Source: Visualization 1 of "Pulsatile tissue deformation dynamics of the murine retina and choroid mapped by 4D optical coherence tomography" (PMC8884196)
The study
The authors image the back of the eye in living, isoflurane-anaesthetised adult mice with OCT and use phase differences between successive B-scans (about 7.7 ms apart) to measure small tissue movements over the heart cycle.

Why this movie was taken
It shows a wildtype mouse (B6SJL background) as the control; no dye or label is used. Three face-on maps of the same area, about 1 x 1 mm, are shown side by side and labelled: displacement ILM (anterior retina, from the inner limiting membrane to about 57 µm below it), outer retina, and choroid. The text implies the scan is centred on the optic nerve head. Colour gives signed axial movement between scans relative to the photoreceptor layer; in the paper's cross-sections blue is posterior and red anterior, presumably the same here, but no colour bar is shown. Flowing blood also changes the phase. Frames are heart-cycle phases sorted after acquisition, so rows come from different beats; the sequence covers one cycle, made to loop. No clock or scale bar.

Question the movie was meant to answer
How, if at all, does displacement vary over the heart cycle and across the area in each of the three layers?

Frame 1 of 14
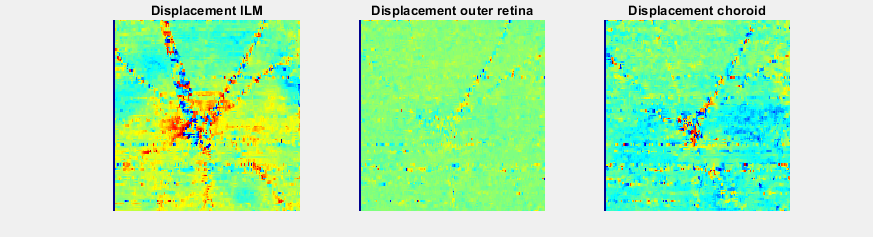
The living mouse retina is fed from two sides, and each heartbeat pushes a pressure pulse into both. The central retinal artery enters at the optic nerve head and branches across the inner retina, with veins returning alongside; behind the photoreceptors, the choroid carries a separate, dense supply. The outer retina between them has no vessels of its own in a healthy mouse. As arteries swell and drain, neighbouring tissue should shift slightly, and the experiment asks how that movement differs by depth, place and heart phase. The maps show movement between scans, closer to velocity than position, relative to the photoreceptors, so a quiet outer retina is partly built in.

At this phase the inner retina is moving, presumably anteriorly, around the nerve head and across much of one half of the field; the opposite half is near zero or moving slightly the other way. The choroid shifts weakly, probably posteriorly, mostly in that same half, while the outer retina is nearly still. Inner retina and choroid thus move away from the photoreceptors, which would fit vascular filling, though one frame cannot establish that. Vessels radiating from the nerve head show mixed-sign speckle from flowing blood, not wall motion; their faint copies in deeper layers are probably projected flow signal.

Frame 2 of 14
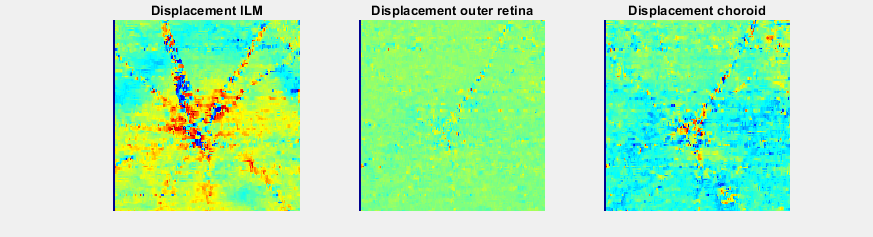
The inner retina is still being pushed the same way, presumably anteriorly, and the push has strengthened around the nerve head. Because the maps show movement between scans, the same sign at two successive phases means the tissue is still travelling, not merely holding a displaced position. The strongest movement now reaches further into the wedge between the two large vessels leaving the disc, and the weaker shift across that half of the retina is more even. The far side remains near zero or slightly reversed.

The choroid keeps its weak opposite drift, while the outer retina stays quiet, so the layers on either side of the photoreceptors are still separating. Arterial filling at the disc, where the large trunks are crowded together, could explain the peak there; a pulse moving the nerve head itself is an alternative. Patchy edges beside vessels may include flow signal and row-to-row beat differences, so I would not read the spread as a travelling wave.

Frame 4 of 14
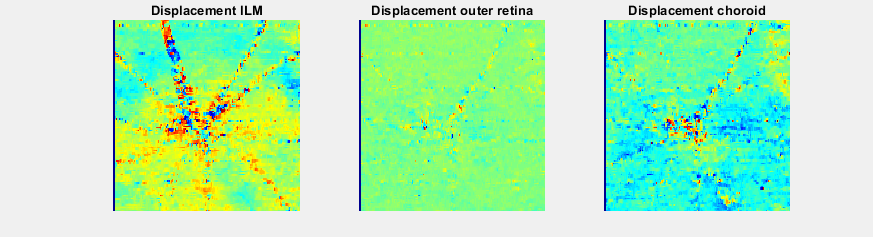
The inner retina is still moving in the same, presumably anterior, direction across the half of the field around and beyond the nerve head, so the separation from the photoreceptors continues. Beside the disc the push held through the intervening phase and now looks weaker, broken into smaller patches mixed with flow speckle. The dip only brings it back to about its level in the first frame, while the broader tissue barely changes, so it is more likely fluctuation from flow and from mixing beats than a true slowing. The opposite half keeps its slight posterior drift, weaker in places.

The choroid's opposite drift continues in the same half, at least as strongly as before, and the outer retina remains quiet. The layers on either side of the photoreceptors are therefore still moving apart at a nearly steady rate. A steady drift lasting several phases looks more like a slow part of the heart cycle than a sharp pulse, though whether it is filling or recoil cannot be told from these frames.

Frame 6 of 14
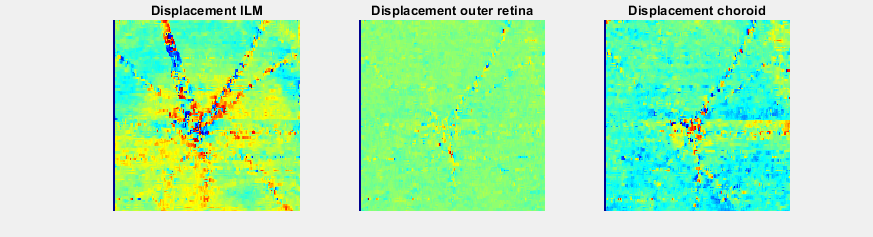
The inner retina and choroid are still moving apart across most of the same half of the field, so the slow separation is not over. The inner retina's push beside the nerve head and its large vessels rose again in the intervening phase before falling back to the smaller patches seen now. Such up-and-down change is comparable to flow and beat-to-beat variation, so it does not date a peak of filling. The broad anterior motion is the firmer result, while the choroid's opposite drift persists and the outer retina stays quiet.

At the level of the disc, on one side of it, the choroid has turned weakly anterior and the inner retina has dropped towards zero. Both layers change together behind a straight edge that follows the scan rows rather than any vessel. Those rows probably come from a beat sorted to a slightly later phase, or were disturbed by body motion. The side that changed may simply have been scanned later within the same 7.7 ms sweep. I would therefore not read it as local choroidal recoil, but it could be the first sign of a new phase.

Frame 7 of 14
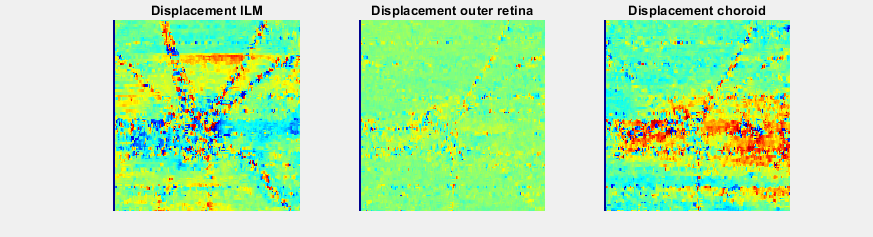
The inner retina and choroid have abruptly reversed in a band through the disc and are now closing on the photoreceptors. There the inner retina moves presumably posteriorly, about as fast as it moved anteriorly before, and the choroid moves anteriorly, clearly faster than its earlier drift; the outer retina stays nearly quiet. The band runs along scan rows on both sides of the nerve head, and the choroid has also reversed in a second, thinner strip of rows well beyond the disc. Rows caught at slightly different heart phases explain these straight shapes, and the strip seen before was probably the first of them. Mixed-sign speckle within the band could mean the phase measurement is failing during fast motion, so the true speed may be higher.

A slow separation followed by a quick reversal weakens my filling reading, since arterial pressure typically rises fast and falls slowly; the quick phase may be systole.

On the opposite side of the disc the inner retina does the reverse. It had been drifting slightly posteriorly and has turned anterior, up to a straight row boundary, while the choroid beneath it has not yet changed. The outermost rows keep their slight posterior drift.

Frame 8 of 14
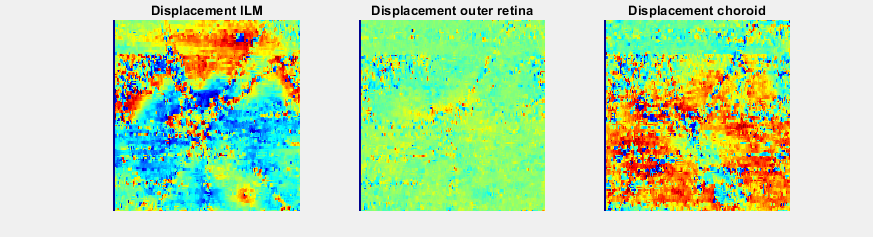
The fast reversal has now taken in most of the field: the inner retina around and beyond the disc moves presumably posteriorly and the choroid anteriorly, both closing on a nearly still outer retina. The band in the last note was therefore probably the first rows to enter this phase.

Toward the far edge the inner retina is moving the other way. Its outermost rows, slightly posterior until now, have switched to strong anterior motion, while the choroid beneath them is still quiet. The inner retina there has thus entered the fast phase with the opposite sign to the disc, and ahead of its choroid.

The border between the two inner-retinal territories is anatomical: it curves near the large vessels rather than following scan rows. A rounded patch beyond the disc, which earlier drifted against its surroundings, has also reversed and still opposes them. The choroid is strong in broad patches but weak just beyond the disc. Uneven vascular supply could explain this, though speckled areas may be failed phase measurements.

The speed suggests systole, but filling should thicken these layers; in human retina, tissue beside arteries expands during systole (PMC8606136). Either pressure is squeezing the tissue around the disc, or the presumed sign is reversed and this is the expansion.

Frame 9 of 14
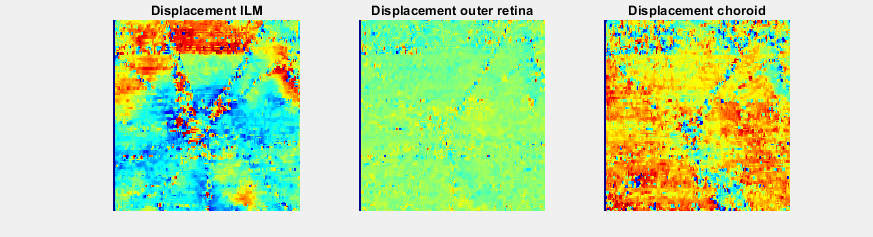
The fast phase has now reached nearly the whole choroid, which moves presumably anteriorly across the field. Around the disc it is already slower and more even. The dense speckle that filled the middle rows has cleared there and appears in the far-edge rows, where the choroid was quiet a moment ago. That fits rows passing through the same fast phase in turn, with speckle marking the fastest motion, rather than a choroidal wave. The choroid remains weaker around the disc and across the far side, both between and outside the diverging vessels, than beyond the disc.

The inner retina still moves posteriorly, most strongly at the disc, but the far-edge rows move anteriorly more strongly than before. There the choroid reverses only now, about one frame after the inner retina in the same rows, whereas in the disc's rows the two layers reversed together. Sorting of rows cannot produce a delay between layers of one row, so the far side may really run on a different timing; phase wrapping could still distort its sign.

Opposite motion also persists in patches outside the large vessels and beyond the disc. If each point is compared with the photoreceptors directly below it, a rigid tilt would cancel, so this is better read as the inner retina thinning around the disc while thickening elsewhere. The outer retina stays quiet.

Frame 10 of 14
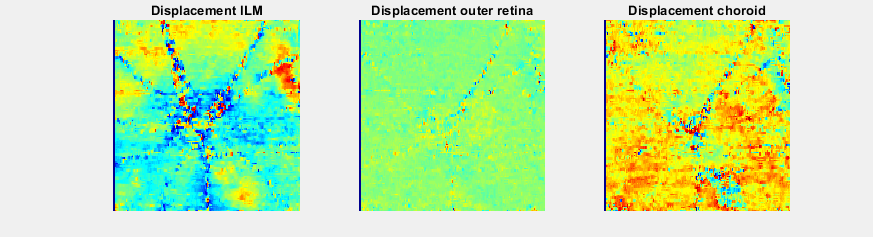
The inner retina and choroid are still closing on the photoreceptors around and beyond the disc, but the fastest stage is over across most of the field. The choroid keeps moving presumably anteriorly, now more evenly, and its dense speckle has cleared from the far-edge rows, as it did earlier around the disc. This supports rows passing through the same brief fast stage in turn. The choroid's weaker motion across the far side persists after the speckle has gone, between the diverging vessels and outside them, so that difference is probably regional.

The inner retina remains strongest at the disc and beside the trunk leaving it on the opposite side, which suggests the motion is coupled to the large vessels or nerve head. The far-edge rows have fallen from strong to weak anterior motion without changing sign, making the phase wrapping I raised less likely, though not excluded. Smaller oppositely moving patches outside the vessels and beyond the disc stay in place, and the one outside the vessels is as strong as before, supporting uneven deformation. The outer retina remains quiet, partly because it lies close to the reference.

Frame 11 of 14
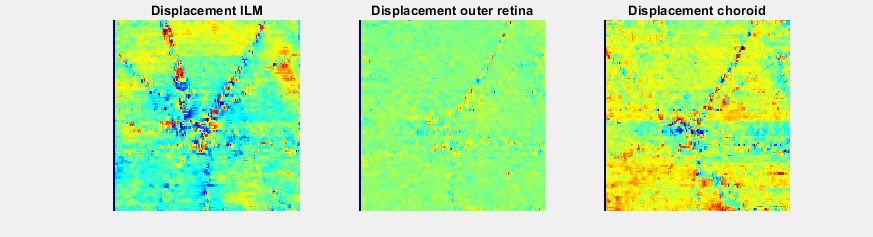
The inner retina and choroid are slowing together, so the rapid closing stroke is running out. The inner retina's strong posterior motion around the disc has fallen to a weak drift, and the choroid's anterior motion has faded, though it stays clearer in the half beyond the disc. Because these maps approximate velocity, the layers are probably nearing their closest approach rather than already returning. Their shared timing favours a common pressure pulse or eye-wall movement over two independently driven layers, but does not settle which.

Rows through the disc again lead: there the inner retina is close to zero and part of the choroid is near zero or slightly reversed. These rows also entered the fast phase first, so this fits a sorting offset better than local recoil.

The inner retina's anterior patch outside the large vessels weakens in place, and the one beyond the disc nearly disappears. Their decline alongside the main motion suggests pulse-linked deformation. Vessel speckle persists as blood keeps flowing, and the outer retina remains quiet.

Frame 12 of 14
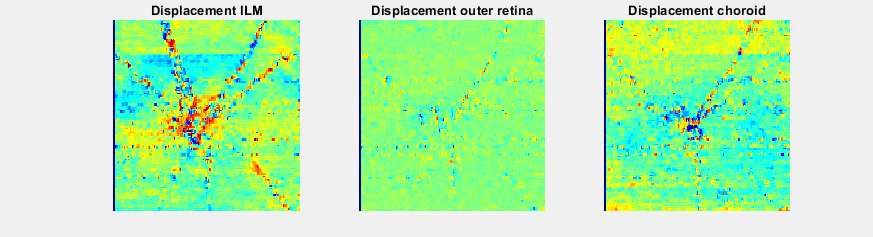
The layers around the nerve head have passed their closest approach and are separating again. There the inner retina has switched from weak posterior to strong, presumably anterior, motion, while much of the choroid around and beyond the disc now drifts posteriorly. The outer retina stays quiet. This probably starts the slow separation seen in the opening frames, so the cycle looks like a brief closing stroke followed by a longer recoil.

The far side rebounds too, with the opposite sign. Between the disc and the far edge, a band of inner retina that had moved anteriorly in the fast stroke and had come nearly to rest has newly turned posterior. The choroid beneath it has not yet reversed, as at the start of the stroke. The band's straight outer edge follows scan rows: the outermost rows still move weakly anteriorly in both layers and are probably one step behind through sorting.

Within the disc's own rows, inner-retinal motion peaks at the vessel trunks and fades to both sides, so the strong rebound there is probably anatomical. Recoil of the trunks or the nerve head could produce it, though flow speckle there obscures which.

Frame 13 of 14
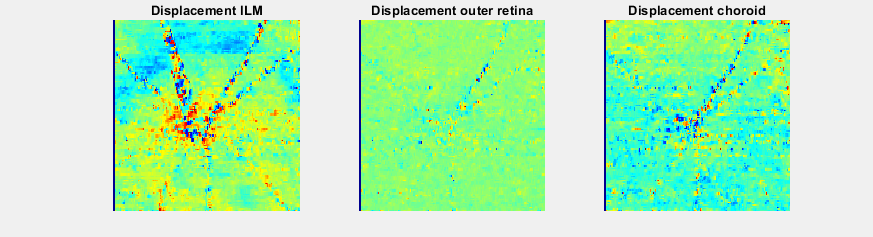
The slow separation has now taken hold across most of the field. The choroid's posterior drift has spread from around the disc into most of the rows that were still moving anteriorly, leaving only patches of the old motion near the far edge. The inner retina's presumably anterior motion has become broader and more even around and beyond the disc, while the strongest rebound there is patchier. The outer retina stays quiet. This is nearly the opening pattern, as expected if the cycle is closing.

Toward the far edge, the inner retina's opposite rebound has moved on by one set of rows. Posterior motion has eased in the band just described between the diverging vessels, persists outside one trunk, has returned outside the other, and now appears in the outermost rows. Those rows moved anteriorly during the closing stroke, so this region moves against the disc in both phases. Local thickening here while the disc region thins, and the reverse, would explain that. The straight row boundary suggests sorting staggers its timing.

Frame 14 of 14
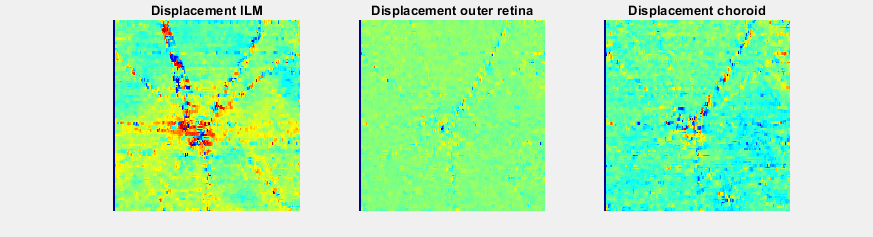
The retina and choroid have settled into the slow separation that opened the cycle. The choroid's last patches of anterior motion near the far edge are gone, leaving a posterior drift that is strongest beyond the disc. The inner retina moves presumably anteriorly around and beyond the disc, and the outer retina stays quiet. Sorting into one looped cycle makes this return expected, so it does not independently show beat-to-beat repeatability.

Toward the far edge and outside the vessel trunks, the inner retina's strong posterior motion has eased to a weak posterior drift, as in the opening frames. The opposition to the disc is therefore not confined to the fast stroke: it lasts through the slow phase at lower speed, and the territory showing it is nearly the same in both. A lasting anatomical difference in how the inner retina deforms around the nerve head explains this better than row sorting.

At the disc, the strongest motion now runs along a few rows to one side, probably beat mismatch added to a real peak there. Whether vessel filling, nerve-head movement or deformation of the eye wall drives the cycle remains open.

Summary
The mouse inner retina is supplied by vessels from the optic nerve head and the photoreceptors by the choroid, so each heartbeat reaches the retina from both sides. Measured relative to the photoreceptors, the two layers move in opposite directions around and beyond the disc. In frames 1–6 the inner retina there drifts presumably anteriorly while the choroid drifts posteriorly. Both reverse in the disc's rows at frame 7 and across most of the field at frame 8. They close rapidly on the photoreceptors through frames 9–10 and slow by frame 11. Separation resumes around the disc at frame 12 and spreads, and by frame 14 the opening pattern is back. On the far side the inner retina does the reverse throughout, in the same direction as the choroid but about one frame ahead of it. The outer retina stays nearly still. If each frame equals one 7.7 ms interval, the cycle lasts about 110 ms, or roughly 560 beats per minute, close to rates reported for isoflurane-anaesthetised mice (PMC13104790); the fast stroke takes about four frames in any one row, about 30 ms. It is probably systolic, but no pulse trace is shown. Whether vessel filling, nerve-head motion or eye-wall deformation drives it remains open.

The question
Partly answered. Displacement clearly varies over the cycle in the inner retina and choroid: slow one way (frames 1–6, 12–14), fast the other (frames 7–10), fading by frame 11. The inner retina varies most across the area. It is strongest around the disc and beside the trunks, and roughly a quarter of the field, toward the far edge and outside the large vessels, moves oppositely in both phases; the slow and fast maps are close mirror images. The choroid keeps one sign almost everywhere once all rows are in phase, but moves about half as much on the far side and less close to the disc. Averaged over the field the choroid swings about three times as much as the inner retina, if the panels share a colour scale, partly because opposite inner-retinal regions cancel. The outer retina barely varies, with only a faint shift near the disc around frame 8, partly because it lies near the reference. Absolute amplitude and direction and wave travel cannot be judged, given no colour bar, row-sorting offsets and flow speckle.

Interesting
1. Around and beyond the disc the inner retina and choroid reverse together, fast one way and slow the other. Under the presumed sign, the probable systolic stroke brings the layers together, which simple filling does not predict; in human retina, tissue beside arteries expands in systole (PMC8606136). Compression is possible, or the sign is reversed and this is expansion. I am confident of the pattern, not the cause. Test: calibrate sign with a known movement, record ECG, and vary eye pressure.

2. The inner retina toward the far edge and outside the large vessels opposes the disc through the whole cycle, strongly in frames 8–11 and 13 and weakly in 1–6 and 14. Its curved border stays in place, so it is probably anatomical. A rigid tilt should cancel against the local photoreceptor reference, so one region probably thickens as the other thins. Moderate to high confidence in the pattern, low in the cause. Test: rotate the scan direction, repeat in other eyes, and map retinal thickness over the cycle.

3. On the far side the choroid moves less in both phases, between and outside the diverging vessels, and follows the inner retina by about one frame (frames 7–9, 12–13), a delay not seen in other rows. Because both layers come from the same rows, sorting cannot create that delay. Uneven supply or stiffness could, but weak choroidal signal or contamination from overlying tissue is possible. Moderate to low confidence. Test: compare with choroidal angiography and rescan with the eye rotated.

